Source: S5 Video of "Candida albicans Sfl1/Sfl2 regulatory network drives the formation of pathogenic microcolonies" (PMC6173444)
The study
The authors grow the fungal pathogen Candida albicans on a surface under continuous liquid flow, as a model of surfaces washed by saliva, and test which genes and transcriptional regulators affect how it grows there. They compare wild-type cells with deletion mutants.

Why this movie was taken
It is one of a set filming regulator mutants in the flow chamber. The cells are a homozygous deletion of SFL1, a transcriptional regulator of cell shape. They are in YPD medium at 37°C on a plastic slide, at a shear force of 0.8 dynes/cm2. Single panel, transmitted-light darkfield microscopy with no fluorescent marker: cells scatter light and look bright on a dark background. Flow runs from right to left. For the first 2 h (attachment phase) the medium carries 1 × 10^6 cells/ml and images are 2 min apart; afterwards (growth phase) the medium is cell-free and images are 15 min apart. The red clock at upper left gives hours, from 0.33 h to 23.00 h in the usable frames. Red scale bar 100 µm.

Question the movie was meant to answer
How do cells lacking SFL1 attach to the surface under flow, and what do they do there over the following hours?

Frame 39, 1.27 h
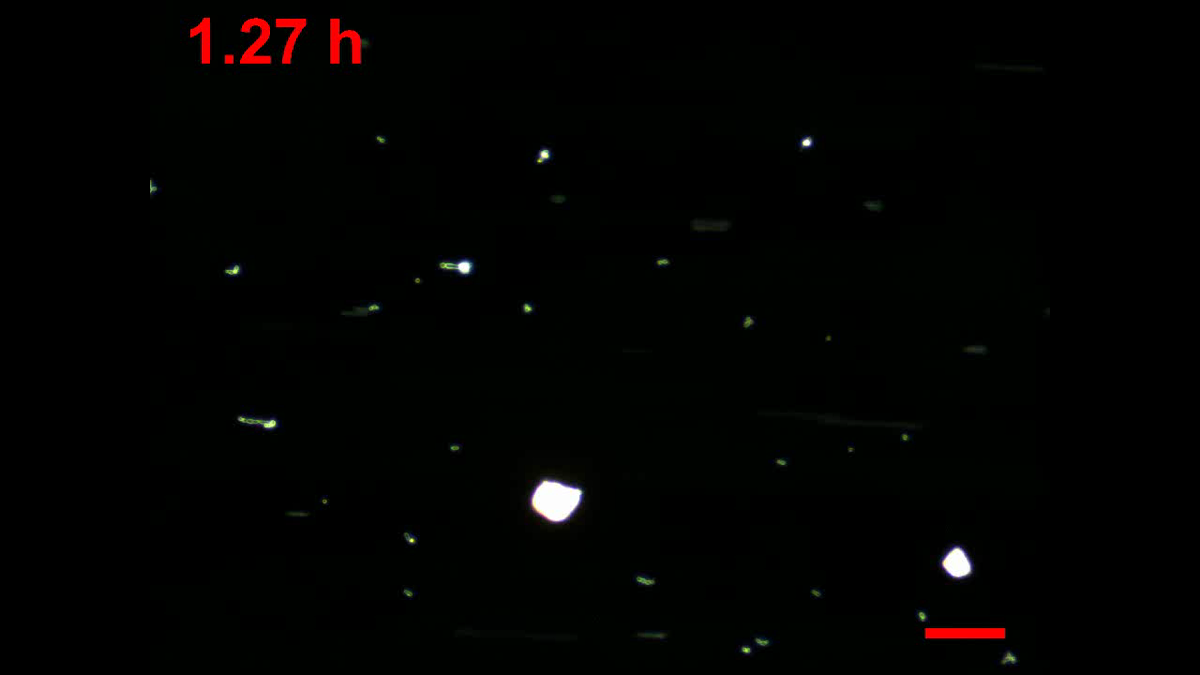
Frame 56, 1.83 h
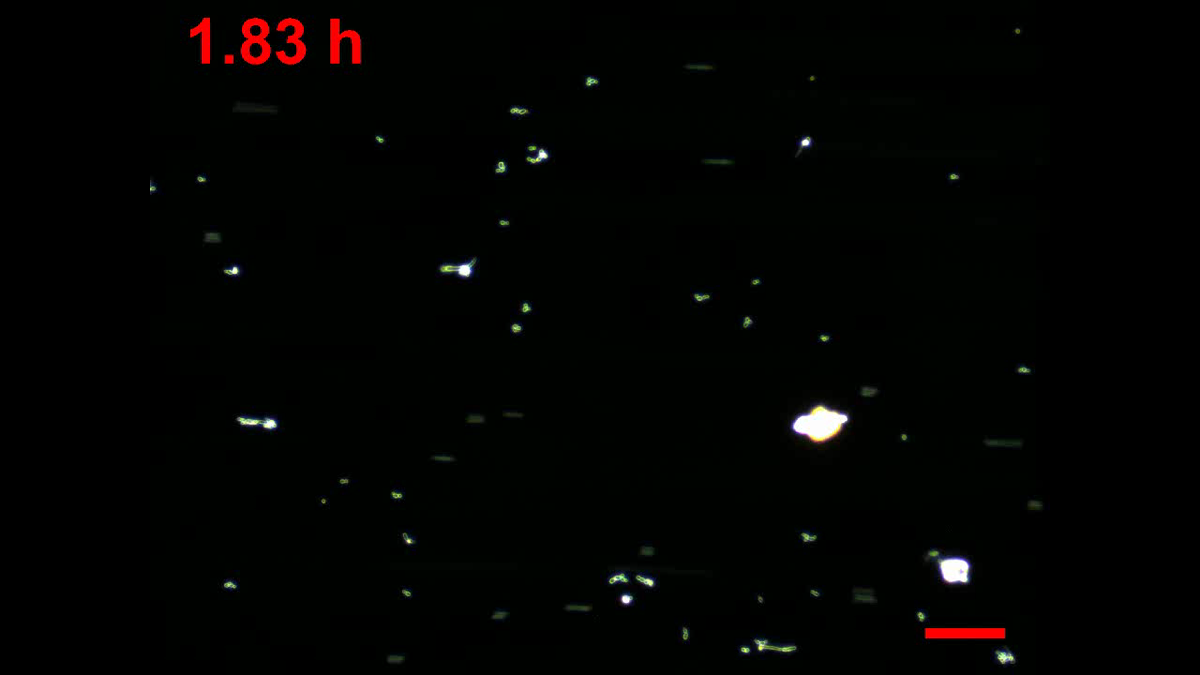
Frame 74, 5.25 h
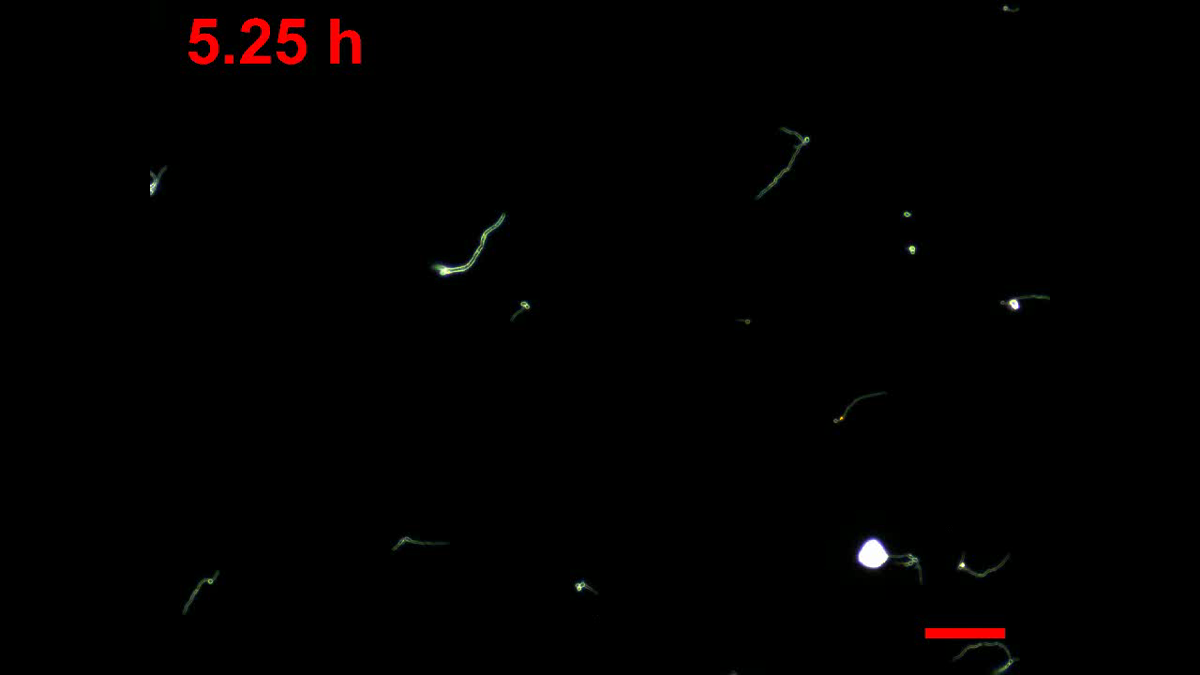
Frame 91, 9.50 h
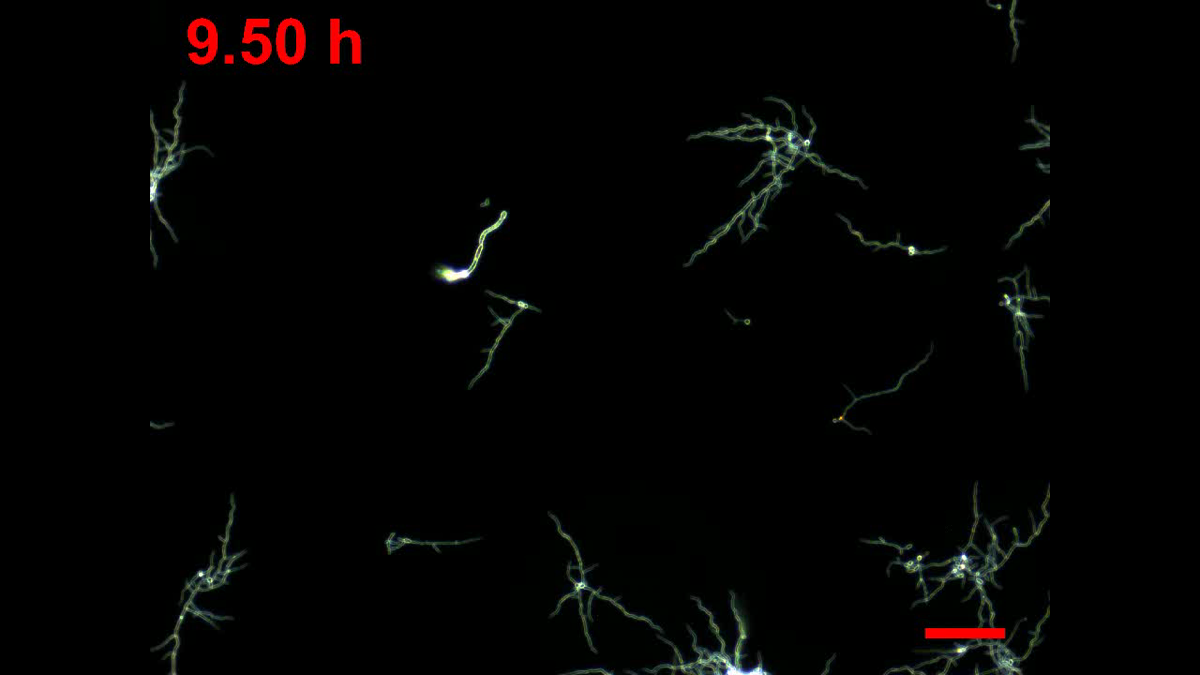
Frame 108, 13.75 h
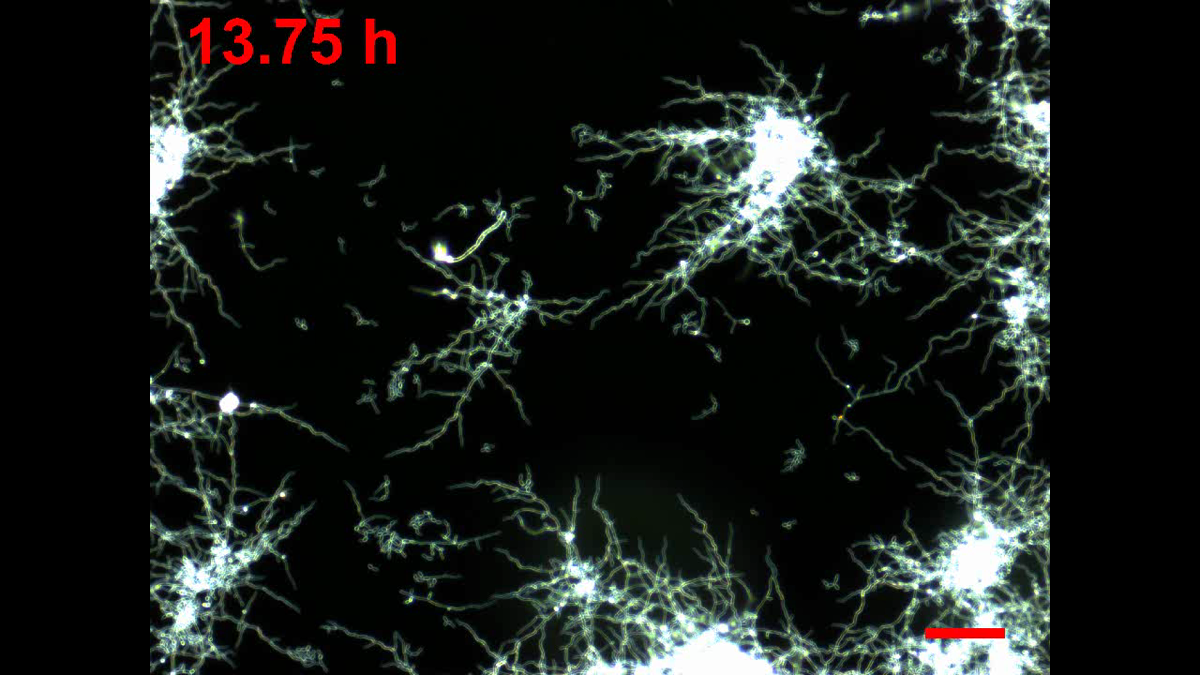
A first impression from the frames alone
Several later colony founders seem to land after the medium became cell-free, one already carrying a filament. Seen on the contact sheets: at 3.75 h the plastic is empty at three sites that hold cells at 4.75 h, and colonies later grow from them. One is the rounded cell my Note 10 called dormant, which germinates by about 5.75 h. One, near the upstream edge, already bears a process of roughly 40-50 µm at 4.75 h. That is more than tips growing at 20-30 µm/h would add in an hour, so it probably arrived as a filament. This weakens my account of founders as firmly bound early settlers and of uneven germination by resident cells. Inference: the disturbance I placed at 3.75-4.00 h, which stripped residents, may also have released cells from upstream surfaces or tubing and so re-founded the population.

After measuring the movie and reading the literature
Some fungal colonies start from late, re-landed cells
In this one film, at least 4 of 15 fungal colonies began from cells that settled about two hours after the liquid feed was made cell-free, at least one already bearing a filament, while about ten came from cells that had settled earlier.

The observation is right and the explanation partly so. In one delta-sfl1 movie, 4 of 15 founders tracked back from 9.5 h arrived late: C (the supposedly dormant cell), E (lower middle) and N (top edge) at 4.00 h, D (upstream edge) at 4.25 h. Ten have unbroken occupancy from before 2 h; one at the bottom edge is undecided. The late sites read zero for seven or eight frames while dimmer hyphae elsewhere stay measurable and residents do not move, so defocus, clipping and stage shift are very unlikely.

D landed as a filament: in its first frame about 26 um of process is visible beyond a bright clump before the field edge cuts it, though only 13 um passes a stricter threshold. Residents lengthen 4-9 um per frame, with single-step measurements noisy. N shows a tail at first sight. C and E landed without long filaments; C germinated only at about 5.5 h.

Where they came from is inferred. Arrivals cluster in steps that strip residents: 12 of 18 strict new objects fall in 3 of 30 steps. The spatial test that would link arrivals to lost neighbours is significant at 3.00 h (5 of 9, p=0.0005) but not at 4.00 h (1 of 5, p=0.12), and fails in crowded WT. C may be a resident doublet carried 140 um downstream; E may be a displaced three-cell group; D entered from outside the view. An upstream source is thus well supported for one of four. Leftover attachment-phase cells and a bubble trigger remain open.

'Re-founded the population' is too strong here: late founders hold 18% of area at 9.5 h and 24% at 11.5 h, or up to about 35% if the undecided one is late.

Landing in the cell-free phase is not special to SFL1 loss; it occurs in all five other movies opened, unequally. WT has 55 strict events, 53 in stripping steps; delta-ndt80 empties and stays nearly empty. In delta-sfl2 the field falls from about 35 objects to one, the last resident is gone by 8.5 h, and it refills to about 220. There, landings do not track stripping (2 of 9), against a single rule. With one movie per strain, strains cannot be compared.

The process is known. The source reports continual detachment and regrowth nearby in WT; the 2017 paper from the same system describes continuous detachment and seeding from upstream. What remains new is dated founder arrivals in delta-sfl1, one as a filament, and the emptied delta-sfl2 field, which I did not find in the passages read. It is a useful caution about these movies, not a new mechanism.

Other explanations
1. Cells there all along but defocused, clipped or hidden: about 2%. Value 0 for 7-8 frames at C, E, N, D, with dimmer hyphae visible elsewhere.
2. Stage shift: about 1%; residents stay in place.
3. All four relocated within the field: about 10%. Possible for C, perhaps E; D and N sit at the right and top edges with no matching lost filament in view.
4. D grew its filament after landing: about 5%. At least 13 um (threshold 30) and about 26 um by eye within one 15-min interval, against 4-9 um per frame in residents. Against my dismissal: thresholded span of F jumps 25 um in one step (73 to 74) because faint hyphae break up, so single-step lengths are noisy.
5. Leftover attachment-phase cells in tubing, or cells passing the filters: about 15%. Against: 0-1 new object per step at frames 66-68; delta-ndt80 stays nearly empty after 4.5 h, though that strain adheres poorly. Not excluded.
6. Bubble or clump as the trigger: cannot tell; saturated bodies move in the same steps.

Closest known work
Nearest: PMC5715965 (opened by keyword; same flow system, WT and delta-hog1). It states 'continuous detachment and seeding', new colonies 'continuing to form from cells that had detached upstream of the imaged region' (a passage that precedes its account of 37C hyphal growth, so apparently room-temperature yeast), rolling of germinated cells before attachment, and early loss of hyphal cells at 37C. What is left as new: dated arrivals of 4 of 15 individual founders at 37C in delta-sfl1, one landing as a filament, and the emptied and refilled delta-sfl2 field.
PMC6707306 (opened by keyword): rolling, attachment, then commitment or dispersal; 23C, bulk rates.
PMC7595616 (opened by keyword): germ-tube cells adhere under flow, 30-min ones about twice as often as yeast; different surface and 4 dyn/cm2.
PMC2647545 (search abstract only): early biofilm detaches whole; loss, not re-landing.
PMC6173444: the source.

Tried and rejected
- Frame registration: jumps at 65 and 69 were moving clumps, not drift.
- Downstream matching: significant at 64 to 65 only; negative at 68 to 69 and in WT. Local relocation not claimed generally.
- Stripping-linked landing as a general rule: rejected, since delta-sfl2 (2 of 9) and delta-efg1 (rho not significant) do not show it.
- My first claim that delta-efg1 and delta-rob1 lack re-landing: withdrawn; strict counts are 19 and 6.
- D's 39 um 'length': withdrawn, it included the clump.
- First length script failed; redone in a check, where whole-colony span is noisy for dim hyphae.
- Object counts after about 11 h here (64 'new') mix landing, growth and merging; not used.

